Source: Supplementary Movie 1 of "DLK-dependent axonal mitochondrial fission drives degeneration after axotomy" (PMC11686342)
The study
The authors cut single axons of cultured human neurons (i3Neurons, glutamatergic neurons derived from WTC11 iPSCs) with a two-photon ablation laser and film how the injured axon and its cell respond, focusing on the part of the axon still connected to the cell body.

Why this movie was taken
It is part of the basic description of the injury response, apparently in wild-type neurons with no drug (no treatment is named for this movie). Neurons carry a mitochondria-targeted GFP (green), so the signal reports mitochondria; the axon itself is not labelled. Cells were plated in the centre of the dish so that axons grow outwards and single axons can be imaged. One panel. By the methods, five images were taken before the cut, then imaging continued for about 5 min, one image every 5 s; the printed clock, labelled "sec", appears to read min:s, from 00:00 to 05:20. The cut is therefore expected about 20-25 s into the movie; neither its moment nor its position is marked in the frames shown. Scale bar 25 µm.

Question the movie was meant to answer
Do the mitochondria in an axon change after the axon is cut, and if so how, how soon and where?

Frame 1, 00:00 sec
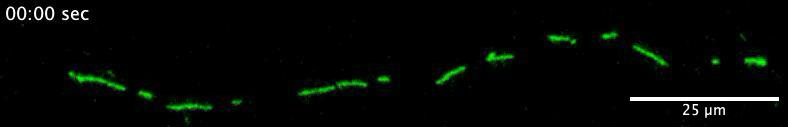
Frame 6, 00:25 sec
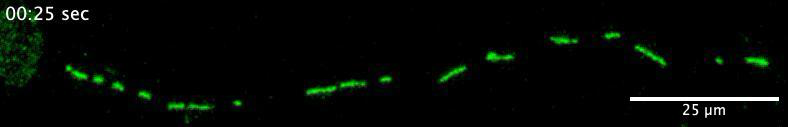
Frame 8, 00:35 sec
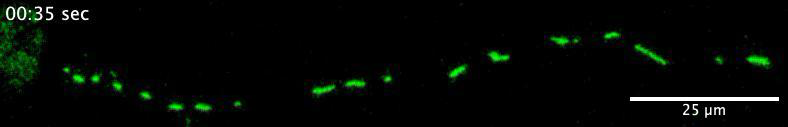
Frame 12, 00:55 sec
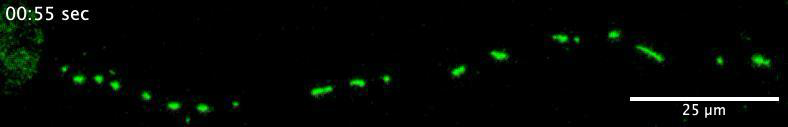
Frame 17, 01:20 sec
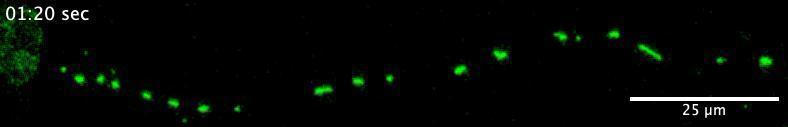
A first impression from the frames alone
One long mitochondrion breaks into a chain of beads within one or two frames, like pearling. Seen: one continuous rod at 00:20 is three pieces at 00:25, and a wound-facing tip piece is separate by 00:35. The beads lie roughly 2-3.5 µm apart. Several near-simultaneous breaks in one organelle differ from a single midpoint division. Inference: a tension- or calcium-driven pearling of the tubule, or inner-compartment constriction with the outer membrane still continuous, could cut the GFP signal at several sites at once. Very fast Drp1 fission at several ready sites remains possible. Matrix GFP cannot separate these.

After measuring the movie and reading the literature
Cut axon's nearest mitochondrion breaks into beads fast
In the first image after one nerve fibre was cut, the long mitochondrion nearest the wound was already broken at two places, with a third break seconds later; the paper already pictures such breakup as fission, and this movie cannot tell whether it starts as pearling of the tube or as very fast ordinary fission.

The needed tests of mechanism (outer-membrane label, bleaching of one bead, Drp1 label, sub-second imaging) do not exist in this material, so the cause is untested.

What is seen is real. The mitochondrion nearest the wound is one object about 11 µm long in all five images before the cut. In the first image after it, marked by the laser scar, it is three pieces at every threshold tried, and the wound-side tip separates 5-10 s later. Two gaps fall from at least 0.59 of the flanking signal to 0.10 and 0.18 in one interval. Breaks less than about 5 s apart cannot be ordered. This is 1 of 13 mitochondria in one axon; a second rod breaks once in the same frame. The breaks accompany a shortening of mitochondria along the axon, to 32-60% of their starting extent, within about 15 s up to 73 µm from the mark and later beyond.

The simultaneity did not repeat. In Movie 11, none of 12 mitochondria breaks cleanly at several sites in the first post-cut frame; the three longest end as 6, 5 and 3 pieces over tens of seconds. Movie 10 shows one neck opening over several frames. With BAPTA, 0 of 19 do so, and the string nearest the wound stays connected at low threshold. In DLK knockout, 1 of 13 splits, at a single site. Counting thus overturned my earlier reading that the nearest organelle breaks at once in those two movies.

Pearling is possible, not shown. Thin necks and rounding suit constriction, and calcium-driven beading initiated independently of Drp1 is known in neurons. But published pearling keeps a continuous imaged contour, whereas gap 1 drops to a few per cent and stays open. Gap 2 stays low at first, then partly refills as its neighbouring beads meet. Very fast DRP1 fission, with several events falling in one 5 s interval, explains the movie nearly as well.

The source paper already shows the event: its text reports shrinkage and fission within 5 s, Fig. 1d is this axon, and Fig. 1e shows single mitochondria becoming several beads. The plotted curves for DRP1 knockdown and BAPTA resemble controls for the first 10-20 s, but they drift before the cut and the JNK-inhibitor curve disagrees. A DRP1-independent first step therefore stays at about one in eight. Overall: a true but largely published observation, from one organelle, with mechanism unresolved.

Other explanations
1. Fast DRP1 fission at several sites, with breaks merely falling in the same 5 s interval: about 35%. For: the paper's DRP1 and P110 tests, DLK puncta at 45% of fission sites, sequential gaps in Movie 11. Against: nothing decisive; the first 10-20 s of particle curves look similar with and without DRP1 knockdown or BAPTA, but those curves drift before time zero, pool all organelles, and knockdown may be incomplete. 
2. Direct mechanical, osmotic or heat damage from the laser near the mark: about 15%. For: the multi-site organelle is the nearest one, and the KO movie's only split is also the nearest. Against: the second rod, about 28 µm away, breaks in the same frame; the BAPTA string does not clearly break. 
3. Touching mitochondria drawing apart: about 5%. For: gap 2 lies at the dimmest interior stretch before the cut (rank 4%), and another object in this movie was a touching pair. Against: gap 1 (rank 71%) and the second rod's gap (rank 90%) lie in bright stretches. 
4. Imaging artefact: not supported.

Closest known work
PMC11686342 (source, opened): same organelle and event shown as fission. Left over: two gaps already present in the first post-cut image, in one organelle. 
PMC5472732 (Cho 2017, opened, passages), the nearest outside paper: matrix-labelled neuronal mitochondria form reversible beads-on-a-string (CoMIC), driven by matrix calcium, initiated independently of Drp1, commoner above 5 µm, often dividing at only one of several constrictions. Same: beading of long neuronal mitochondria linked to calcium. Differs: spontaneous and reversible there; lasting gaps after a cut here. 
PMC13627768 (pearling review, opened, passages): calcium-induced pearling within seconds independent of canonical fission machinery, citing Landoni et al. (primary paper not found); warns that fragments or a matrix label do not prove pearling, and cites beaded mitochondria in axons during Wallerian degeneration in 1962. 
PMC8209475 (opened, passages): axotomy causes Drp1-dependent fragmentation; earliest in vivo time in the passages read is 2 h. 
PMC11853634, PMC7225088: abstract openings only.

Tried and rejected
My first reading that the nearest organelle also breaks in the first post-cut frame under BAPTA and in DLK KO: rejected after counting. The BAPTA string was already several objects at threshold 90 and stays connected at 40-60; the KO organelle has one gap that deepens over frames 6-8 from a saturated, bilobed start. Gaps only at already thin spots: true for gap 2, false for gap 1 and the second rod. Length alone decides division: the 7.2 µm object at 106 µm did not divide while the 8.1 µm rod did, and distance is confounded; one 4.9 µm object became two but was also two in frame 3. Bead spacing as proof of pearling: 2.4-4.2 µm, uneven, one organelle, radius unresolved. Bead drift as proof of separation: a slack tether would allow it. Gap permanence: gap 2 partly refills as beads meet. Automatic counts in the BAPTA movie are unreliable near the mark because the organelle moves, and faint objects flicker in number.

